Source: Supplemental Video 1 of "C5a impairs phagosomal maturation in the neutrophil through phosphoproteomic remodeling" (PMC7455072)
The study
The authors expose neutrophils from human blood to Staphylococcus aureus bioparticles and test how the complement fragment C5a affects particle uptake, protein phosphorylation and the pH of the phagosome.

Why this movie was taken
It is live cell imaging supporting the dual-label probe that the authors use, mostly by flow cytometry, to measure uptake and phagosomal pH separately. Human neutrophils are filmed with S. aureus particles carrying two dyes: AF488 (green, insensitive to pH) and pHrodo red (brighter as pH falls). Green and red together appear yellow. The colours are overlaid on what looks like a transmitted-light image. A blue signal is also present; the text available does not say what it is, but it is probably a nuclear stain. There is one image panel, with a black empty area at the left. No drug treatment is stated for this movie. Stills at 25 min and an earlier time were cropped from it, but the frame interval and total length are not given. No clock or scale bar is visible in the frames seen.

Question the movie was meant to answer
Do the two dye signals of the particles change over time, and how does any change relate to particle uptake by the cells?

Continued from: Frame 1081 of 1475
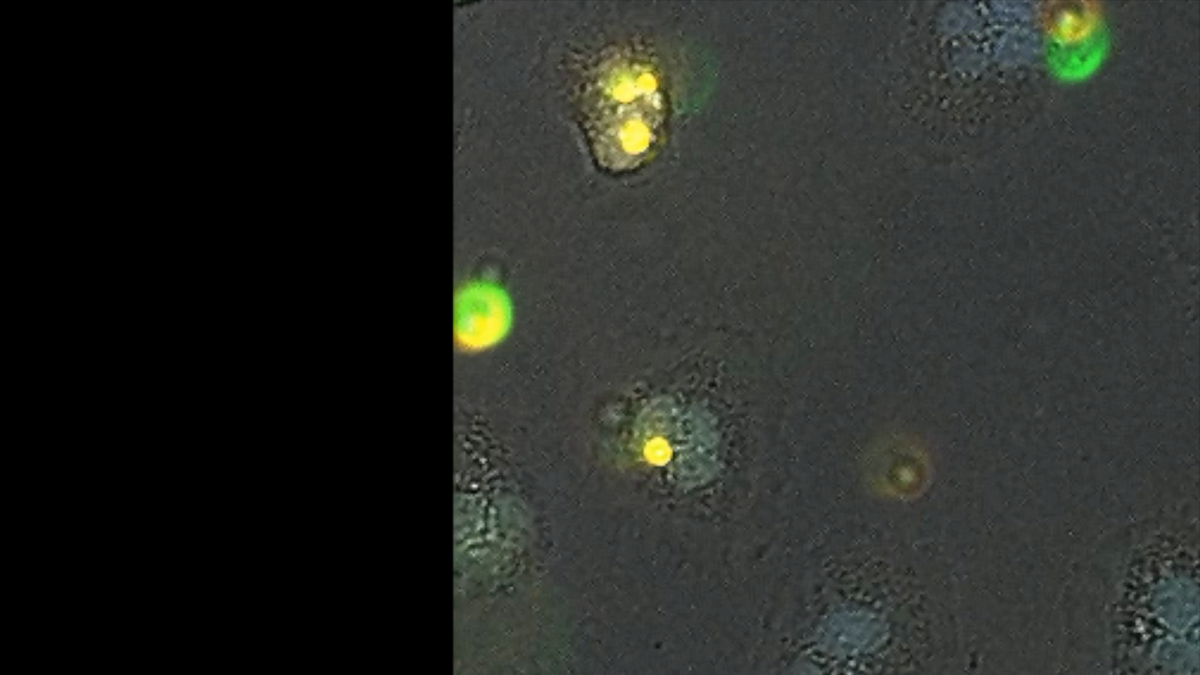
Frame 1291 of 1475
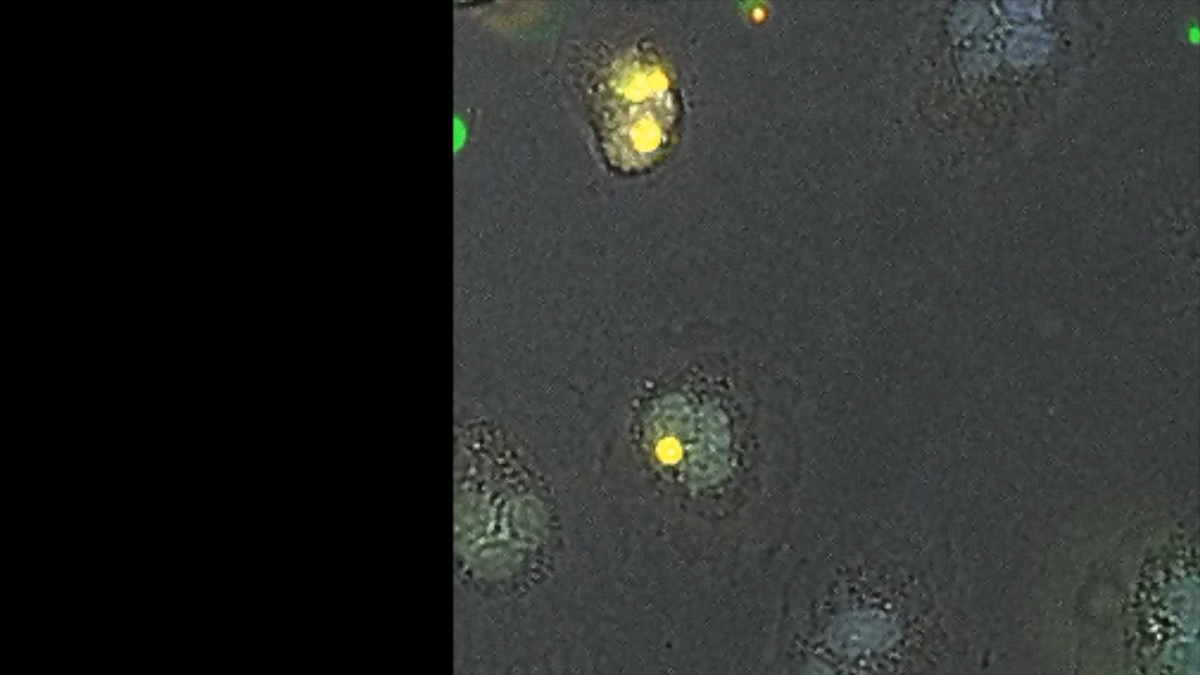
The neutrophils retain their cargo but capture nothing new, even from repeated contacts. A bright free particle, probably the same one throughout, leaves the upper-edge cell, crosses the gap over several exposures and overlaps the upper cell's compact rear. At the next exposure a dual-signal particle lies just beyond the cell on the far side, and after that an AF488 particle is at the image edge. Convection probably carried it over or past a cell surface whose receptors did not hold it; the rear may also be less ready to build an actin cup, though particle height is unknown.

The haze and small body beside the central cell, which I left as possible attachment, are gone, so stable binding is not supported. A dual-signal haze over the left cell is likewise brief. Some free particles here are dominated by pHrodo although no cell encloses them, so pHrodo-rich cargo cannot be identified by its dye balance alone.

The upper cell's three cargoes and the central one stay registered inside. The left small cargo keeps broadening while the large one does not, and a diffuse signal in both dyes strengthens in the cell's rear. Dye may be spreading from the cargo, but neither dye gains on the other, so this is not evidence of further acidification. The central cell's thin margin and the visible nuclear lobes suggest intact, spread cells.

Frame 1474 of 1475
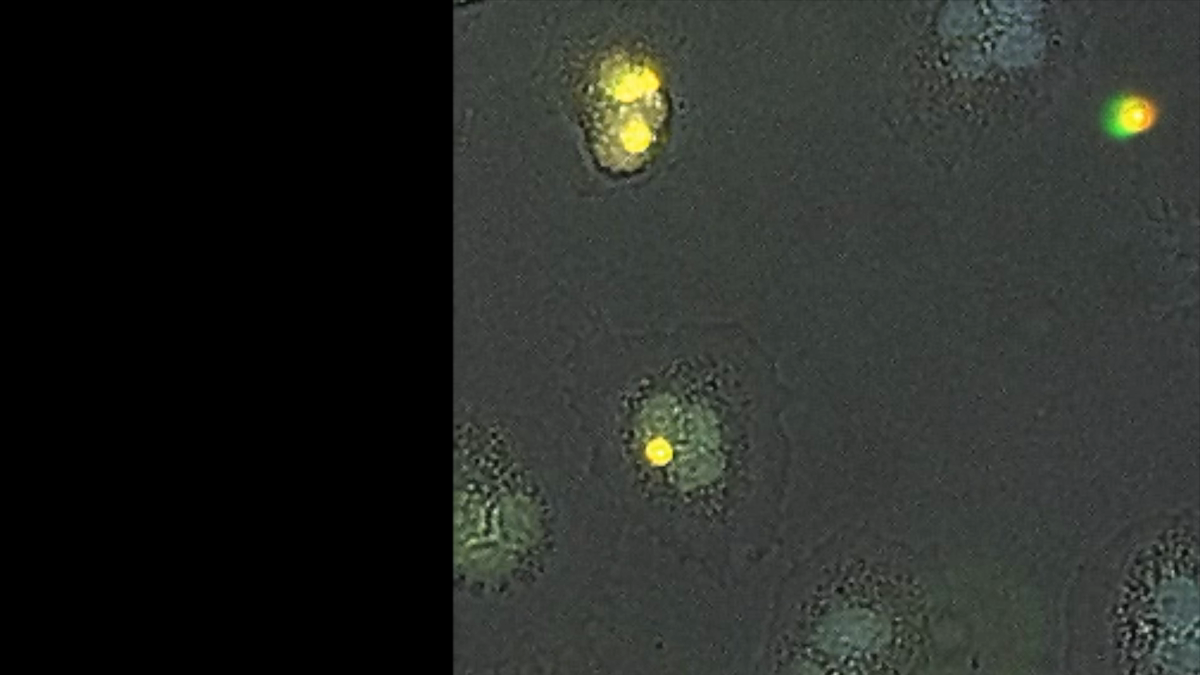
The neutrophils end the movie spread and intact, holding the cargo they took up early and capturing nothing new. A free particle nears the upper cell's flank, lies over its granular front at the next exposure, then reappears beyond the opposite side and leaves. It probably passed above the cell, since binding would have left a fourth held spot.

Another particle, near no visible phagocyte, shows strong pHrodo offset from its AF488, again consistent with motion and not acidification. It moves one way and then turns, while the first heads the opposite way, so the uniform convection I favoured at frame 961 is too simple; irregular flow plus diffusion fits better.

The central cell's thin lamella now has a clearer, broad outline, though focus may contribute. Its cargo and the upper cell's three stay registered, without further pHrodo gain, and the diffuse signal in both dyes around the upper cell's cargo persists. Overall, pHrodo rose relative to AF488 in cargo held by both the central and the upper cells: the central cargo changed first, from the opening exposures to about frame 214, and the upper cell's large cargo rose steeply from about 184 to 304, with the small ones rising more slowly. This is consistent with uptake preceding phagosomal acidification, but neither moment of sealing nor actual pH is shown.

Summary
Neutrophils hold *S. aureus* particles in phagosomes, where V-ATPase adds protons and NADPH oxidase activity consumes them; other work finds neutrophil phagosomes less acidic than those of macrophages [PMC7829662], and some reports find them alkaline [PMC6405516]. AF488 reports the particle, and pHrodo reports acidification. Each exposure lasts about 30 video frames, so the movie holds 50 time points; the real interval is unknown.

At frame 4 the central and upper cells already carry particle signal, so binding and any sealing are mostly missed. The central cargo gains pHrodo from the start: its display ratio to AF488 climbs from about 0.5 to 0.9 by frame 124 and levels off near 1.05 from about 214, while the cell retracts once and then spreads. The upper cell's large cargo stays near 0.3, like most early free particles, until about 154. It then rises to parity by 304 and moves inward, and by 364 the cell is polarised. Its two small cargoes rise more gradually and unequally, the right one reaching parity by about 500 and the left one approaching it by about 750. Later, cells keep their cargo and many particles pass or touch them, but none is clearly captured. The spread cells show no visible lysis.

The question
Yes for dye balance, only partly for uptake. pHrodo rises relative to AF488 in cargo already held by two cells: the central cargo over frames 4 to 214, the upper cell's large cargo over 184 to 304 and its small ones over about 124 to 750. The best evidence is the time course itself. In the central cargo pHrodo more than doubles while AF488 does not fall, so loss of AF488 does not explain it. Over the same early exposures a free particle near the lower cells stays near 0.3, and so does the upper cell's large cargo, which argues against a display change. No new particle is clearly taken up meanwhile. This fits acidification following uptake.

The movie does not show engulfment from start to finish or sealing, and the overlay gives no calibrated pH. Focus, saturation after about frame 214 and a drop of the nuclear signal at frame 991 limit comparison. Some free particles also show strong pHrodo, early (214, 304) and late (961, 1474), so dual signal alone does not prove an acidic phagosome.

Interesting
1. Phagosomes gain pHrodo at different times and rates, even within the upper cell: the large cargo jumps from about 0.3 to 1.0 within about five exposures (154 to 304), while the small ones take many more. Each may have its own balance of proton pumping and oxidase activity, or sealing time, focus and clump size may differ. Moderate confidence. Test with calibrated ratio imaging, a membrane marker for sealing, and bafilomycin or diphenyleneiodonium.

2. Free particles differ widely in dye balance. Most early ones are near 0.3, but one near the left cell is already 0.5 to 0.7 (124, 214). Late ones range from nearly AF488 alone (1321) to pHrodo-dominant (above 1.2 at 1111 and 1201). They could be clumps of different size or labelling, particles released from cells, or the result of AF488 bleaching, acidified medium or display scaling. Low confidence in any one. Test with cell-free wells, raw intensities and an outside-only antibody.

3. A diffuse dual-dye signal builds up in the upper cell around its cargo from about frame 450 and is strong by about 1290, while the left small cargo broadens more than the large one does. Dye may be leaving degraded cargo. A weaker tint also rises gradually in cells without visible cargo and was there before the nuclear signal dropped, so autofluorescence, photoconverted nuclear stain or bleed-through must contribute or be excluded. Low confidence. Test with single-dye, stain-only and protease-inhibitor controls.

